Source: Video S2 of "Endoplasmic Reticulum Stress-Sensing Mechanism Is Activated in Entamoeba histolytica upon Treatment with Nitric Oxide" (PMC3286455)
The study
The authors expose trophozoites of the parasitic amoeba E. histolytica (strain HM1:IMSS) to nitric oxide (NO), a molecule released by host immune cells. They examine the endoplasmic reticulum (ER) by live and fixed-cell imaging, and also gene expression and metabolic enzyme activities.

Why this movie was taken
It is the treated half of a live-imaging pair; the other movie shows an untreated amoeba. The trophozoite expresses GFP-KDEL-FLAG, a fluorescent protein retained in the ER, shown here as white on black in a single panel. Amoebas were embedded in a type I bovine collagen matrix at 37°C to limit detachment. The NO donor sodium nitroprusside (SNP, 1 mM) was added on top of the matrix immediately before imaging. Spinning disc confocal, 40× objective, 0.5 µm Z-step; one stack per minute for 1 h is stated, but this file has only about 10 frames and no printed clock, so the interval between frames is uncertain. Scale bar 30 µm.

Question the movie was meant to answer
Does the distribution of the ER marker in a living amoeba change over time after the NO donor is added, and if so, how and when?

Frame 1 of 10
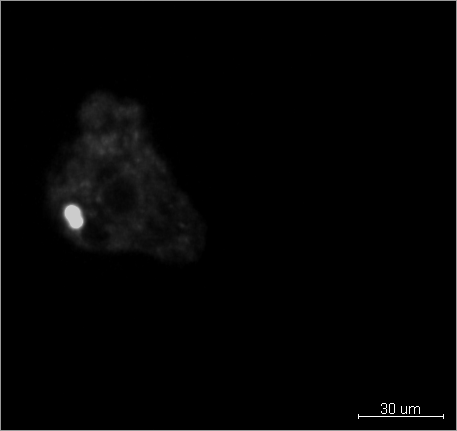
This is a single Entamoeba histolytica trophozoite, the motile, tissue-invading stage of the parasite, with its ER lumen marked by GFP-KDEL-FLAG. The KDEL tag normally keeps proteins in the ER, where secreted and membrane proteins fold. Fixed-cell work long suggested scattered ER vesicles in this amoeba, but live studies support a continuous, mobile compartment that is carried along as the cytoplasm streams into pseudopods. Host macrophages release NO, which can modify protein cysteines and impair metabolic enzymes. SNP now supplies it from above the collagen, so the question is whether the stressed ER keeps its spread-out form.

At the start, the ER still extends through most of the cell: the marker gives a faint, mottled mesh reaching into the lobed projection at one end and the broad lobe at the other. Rounded gaps exclude it, probably vacuoles, although the large central one could be the nucleus. The irregular outline suggests an amoeba that is still spread and polarised; one frame cannot show movement.

One compact, two-lobed body near the cell margin, about 9 µm long, is far brighter than the mesh. It may be a dense accumulation of the reporter or ingested fluorescent material. Because it is already present just after SNP addition, it cannot yet be attributed to NO.

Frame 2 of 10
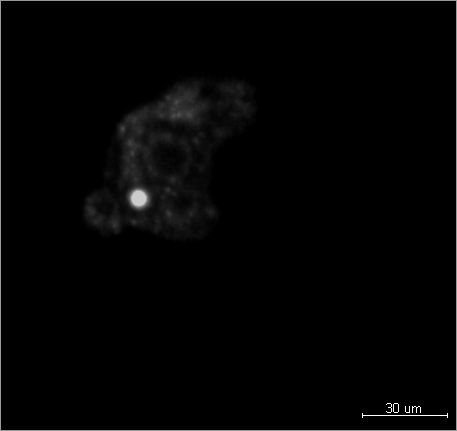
The amoeba is still actively crawling and carrying its ER along. Since the last frame it has pushed a broad lobe out to one side, and the large rounded gap has shifted about 20 µm in the same general direction. The marker fills this new lobe and is densest at its base and along one flank, as expected if cytoplasmic streaming feeds ER into the advancing pseudopod. The opposite end now has a small rounded lobe joined by a faint neck, probably the trailing uroid, though a second protrusion is possible.

The mesh remains extended, with some brighter grains. These could be early ER condensation or simply thicker cytoplasm, so a response to NO is not yet evident. The marker outlines the large gap more clearly, which fits ER around a nucleus but equally a vacuole.

The bright body travels with the cell and now looks round, about 6 µm across. It may have turned end-on, or its two lobes may have overlapped or merged.

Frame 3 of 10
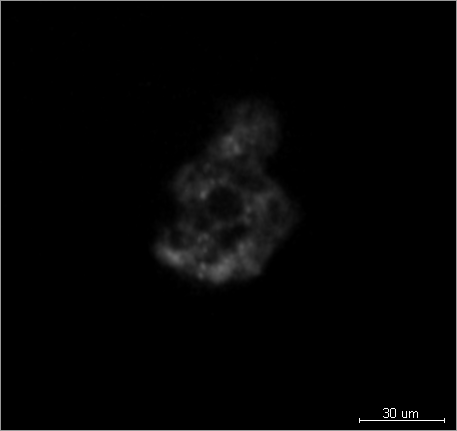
The trophozoite is still motile and reorganising its cytoplasm, so the NO donor has not yet stopped its movement. The cell body and the large gap have both shifted about 25 µm, and the small lobe called a probable uroid is gone, presumably retracted or absorbed. The earlier broad lobe is now a narrower projection. ER marker is densest in patches along the opposite margin, which faces roughly the direction of travel; streaming may be packing ER into a new front.

The ER still forms a mesh between vacuole-like gaps. The broad patches may be early condensation, but crowding in thicker cytoplasm explains them equally well. The large gap has stayed round, with a rim of marker, through three frames, as a nucleus bordered by ER would. At about 12 µm across it is large for a nucleus, so a vacuole remains possible.

The very bright body has disappeared. It may have been expelled, dispersed or carried out of the imaged depth, and one frame without it cannot separate these.

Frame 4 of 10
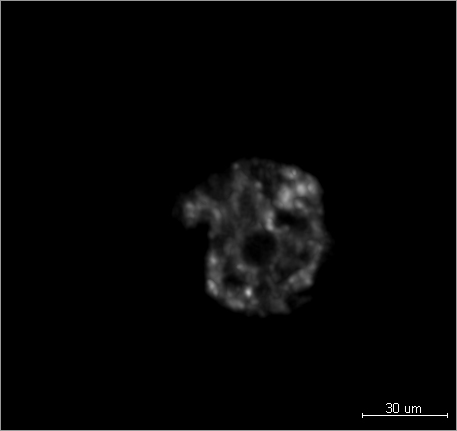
The amoeba has drawn in its long projection and become more compact, and its ER marker is still a connected mesh. The mesh is brighter and better resolved than in the last frame: it runs between the vacuole-like gaps as thick strands, with denser knots of about 3-5 µm along much of the margin and a cluster of larger clumps in the cortex on one side. These knots could be early condensation, as NO stress might cause. They do not yet stand out from the mesh more than the dense patches of the last two frames did, since mesh and clumps have brightened together. Sharper focus and a more compact cell could account for the grainier look, so the ER has not visibly fragmented.

The cell is not paralysed. The large gap has moved about 20 µm, and a short, hooked lobe containing marker now juts from one side, either a new pseudopod or what remains of an older protrusion. The gap stays round and about 11-12 µm wide while its neighbours change shape, so an unusually large nucleus remains possible alongside a vacuole.

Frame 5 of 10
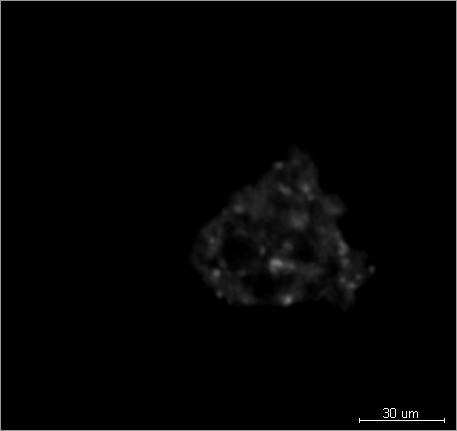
The amoeba is still remodelling its body: it has withdrawn the hooked lobe and become roughly triangular, with a tapering tip, a small rounded bulge on one flank and a grainy lobe at the corner facing away from the old hook. Its actomyosin cortex is therefore probably still working under NO exposure.

The large cortical ER clumps of the last frame are no longer seen; they may have broken up, streamed elsewhere or left the imaged depth. What remains is dimmer, diffuse marker with more scattered grains, mostly about 3-4 µm across and some smaller, plus one denser strand between the gaps. The grains now stand out from the mesh slightly more than before, so this could be ER beginning to fragment. But the whole cell is little more than half as bright as in the last frame, and a changed focal depth would also hide thin ER links while leaving the grains visible.

A round gap about 11 µm wide persists toward one corner and is probably the one seen before. The other gaps are less regular, and at least some are probably vacuoles.

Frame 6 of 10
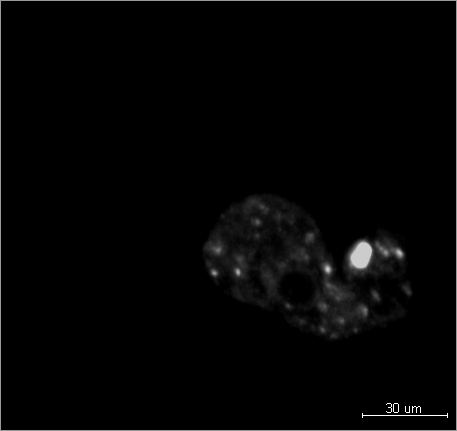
The ER marker now stands out clearly as separate spots, the strongest sign so far of condensation or fragmentation. Grains of about 2-3 µm are scattered through the whole body, the marker between them is dim and the dense strand is gone. The brightest marker is now about 4.2 times the typical level in the cell, against 2.5-3.6 times in the earlier frames. Uniform bleaching or dimming would not raise that contrast, so the ER may be collapsing into dense pieces under NO stress, although sharper focus could contribute and thin links may be too faint to see.

The amoeba has reshaped into a smooth, rounded lobe joined at a notch to a curved, grain-rich extension, so its motility persists. The two parts together cover the same area as the cell did in the last frame, which favours one reshaped cell over a second amoeba pressed against it. A round gap about 12 µm wide lies near the junction, matching the earlier one in size.

A very bright body, about 7 by 10 µm, sits on the extension. If it is the one from frames 1 and 2, it had probably only left the imaged depth, which would mean each frame samples only part of the cell. Its early presence prevents attributing it to NO.

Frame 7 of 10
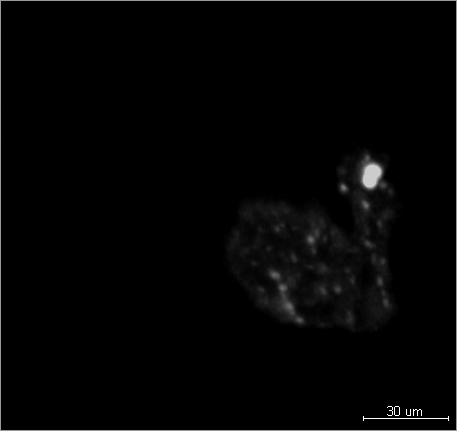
The ER marker stays broken into separate grains while the amoeba changes shape around them, so the punctate pattern has now lasted through two very different cell shapes. Grains mostly about 2-3 µm across are scattered through the broad body, and others line up as beads along the extension. Four larger ones form a chain about 19 µm long near the body's far flank, still joined by faint marker. Such chains could be ER strands pinching into fragments under NO stress, or grains aligned by cytoplasmic flow. The diffuse marker between grains has dimmed further while many of the grains have held their brightness, so the contrast between them has risen again, to about five times the typical level. That fits marker continuing to leave the mesh for the grains, but a thinner sampled depth through the mesh could look the same.

The extension has straightened into an arm about 13 µm wide, carrying the very bright body some 28 µm. Motility therefore persists, although a dark cleft at the arm's base keeps a second amoeba possible. The bright body is two-lobed and about 9 µm long, as in frame 1, supporting its being the same object. The round gap is no longer distinct; it may have deformed or left the imaged depth.

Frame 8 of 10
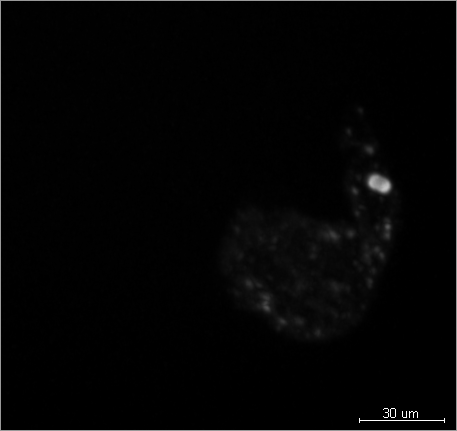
The amoeba is still extending its arm: scattered ER grains now reach about 15 µm beyond the arm's previous tip, as if streaming cytoplasm is carrying ER pieces into a pseudopod. The very bright body turned but moved only about 4 µm, so the tip advanced past it. The main body stayed nearly in place. The dark cleft at the arm's base has closed and a smooth outline joins the two, which favours a single cell.

The ER marker remains punctate. The chain of four grains has been replaced by a looser row along the same flank, and other grains gather near the notch and along the arm, leaving the interior dim and faintly mottled. This fits persistent fragmentation with little connecting mesh. However, the bright body has also dimmed, so a general loss of signal through bleaching or focus could hide thin ER links.

No longer saturated, the bright body shows a paler middle between brighter ends, which fits two joined parts or a fluorescent shell around ingested material.

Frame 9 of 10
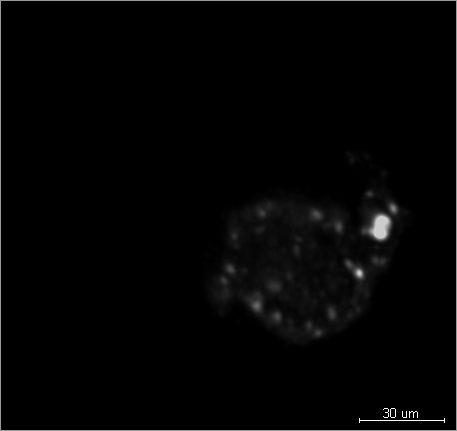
The amoeba is pulling its arm back while its ER marker stays in separate grains. The arm's faint tip has retreated about 16 µm and the very bright body has come back about 15 µm with it, while the main body has stayed in place and become rounder. A faint small lobe now bulges from the opposite flank. Cortical contraction probably drives the withdrawal, so the cell still remodels, though it is travelling little.

About a dozen prominent grains, mostly 2-4 µm, now line the margin, with a brighter pair near the arm's base, and the interior holds only dim mottling. The grains are about as numerous and as wide as in the last frame. They look brighter, but the marker between them has brightened in proportion, so this frame does not show small fragments merging or compacting further. The retracting cortex or cytoplasmic flow may have carried grains to the margin, or the imaged depth may have changed.

The bright body is saturated again, so its dimming in frame 8 was probably focus or orientation rather than bleaching. The contrast between grains and mesh was the same in the dim frame and in this brighter one, so overall brightness does not create the punctate pattern; this modestly strengthens the case for fragmentation.

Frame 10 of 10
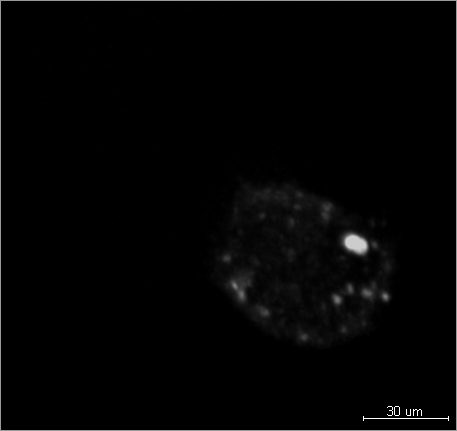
The amoeba has finished withdrawing its arm and taken on a smooth, rounded outline, with its ER marker still in separate grains. The notch is gone and the very bright body has moved about 11 µm inward, now lying within the body's outline, which strongly favours a single cell over two touching ones. The small lobe on the opposite flank has also been absorbed. The outline covers about 20% more area than in frame 6, so the cell has not shrunk into a ball; it has probably spread or flattened, or the imaged section is broader. NO may be slowing the cell, or this may be a pause between pseudopods.

Four grains of about 3 µm now form a row near the former arm base, and an elongated pair with a diffuse haze lies at the opposite margin. Grain number and width are unchanged, but the marker between grains is dim and the contrast is the highest of the movie, about six times the typical level. Faint mottling remains, clearest at one end, so some mesh may survive.

Overall, the marker went from an extended mesh to grains that emerged around frames 5-6 and persisted through large shape changes. This fits NO-induced ER fragmentation, although focus and sampled depth remain alternatives and one treated cell cannot prove that NO is the cause.

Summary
This *E. histolytica* trophozoite carries its ER with the cytoplasm as its cortex extends and withdraws lobes. NO from SNP could disturb that ER by modifying cysteines or impairing metabolism, but the movie does not show mechanism. Timing is uncertain: ten evenly spaced frames over 1 h would be nearly 7 min apart, whereas one-minute spacing would make the whole file about 9 min.

In frames 1-4 GFP-KDEL-FLAG formed a mottled mesh around rounded gaps while the amoeba crawled and reshaped; frame 4 had dense clumps, but within its brightest mesh. Grains began to stand out in frame 5 and were distinct by frame 6. Frames 7-8 carried them into an extending arm; frames 9-10 withdrew it, and the cell took a rounder, slightly larger outline with only faint mottling between grains. Grain number and width then stayed steady (about 20, mostly 2-3 µm), while the brightest marker rose from 2.5-3.4 times the cell's typical level in frames 1-4 to 4.2-6 times in frames 6-10.

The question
Yes for the marker, only partly for the cause. It changed from mesh to grains, starting around frame 5, clear by frame 6 and lasting to frame 10: roughly 27-33 min if evenly spaced over 1 h, or 4-5 min at one-minute spacing. The untreated amoeba of the paired movie (Video S1) kept a continuous mesh through all ten frames, with the same contrast at about 2-3 and no trend, although it too was embedded and imaged. That makes embedding or imaging alone a weaker explanation and supports NO-induced fragmentation. Reviews report fragmentation under NO (PMC5755502), but citing this same study. Uniform bleaching would not raise the contrast. Focus or sampled depth could still hide thin links; photobleaching-recovery experiments would test continuity. One cell per condition is not proof, and spent SNP is needed to control for its cyanide and iron products.

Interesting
1. The amoeba travelled about 70 µm between frames 1 and 6, then its main body stayed nearly in place although its arm moved. NO may impair migration: amoebas adapted to another NO donor have less F-actin and move less (PMC5440460). But the untreated amoeba also stopped travelling, after frame 4, so the stall is not specific to NO here. Track many treated and untreated cells with an actin reporter.

2. A very bright body, often two-lobed and about 9 µm long, is present in frames 1-2 and 6-10, with a paler middle in frame 8. It could be ingested material or a reporter aggregate. I am fairly sure it is one object that predates most of the exposure; its absence from frames 3-5 suggests that each frame samples only part of the cell's depth. The untreated amoeba has a much smaller bright spot, so bright spots need no NO. Test with anti-FLAG staining, spectral imaging and unlabelled amoebas.

3. By its scale bar this amoeba covers about four times the area of the untreated one, and its round gap is about twice as wide (10-12 against 5 µm). Everything being doubled suggests either a truly giant, perhaps polyploid cell whose gap is a large nucleus, or a twofold scale error in one movie; image noise is also coarser in the untreated movie, which fits different magnification or binning. If the scale is wrong, all sizes here would halve, but the mesh-to-grain change would stand. Confidence is low. Check the calibration and use live DNA and vacuole dyes.

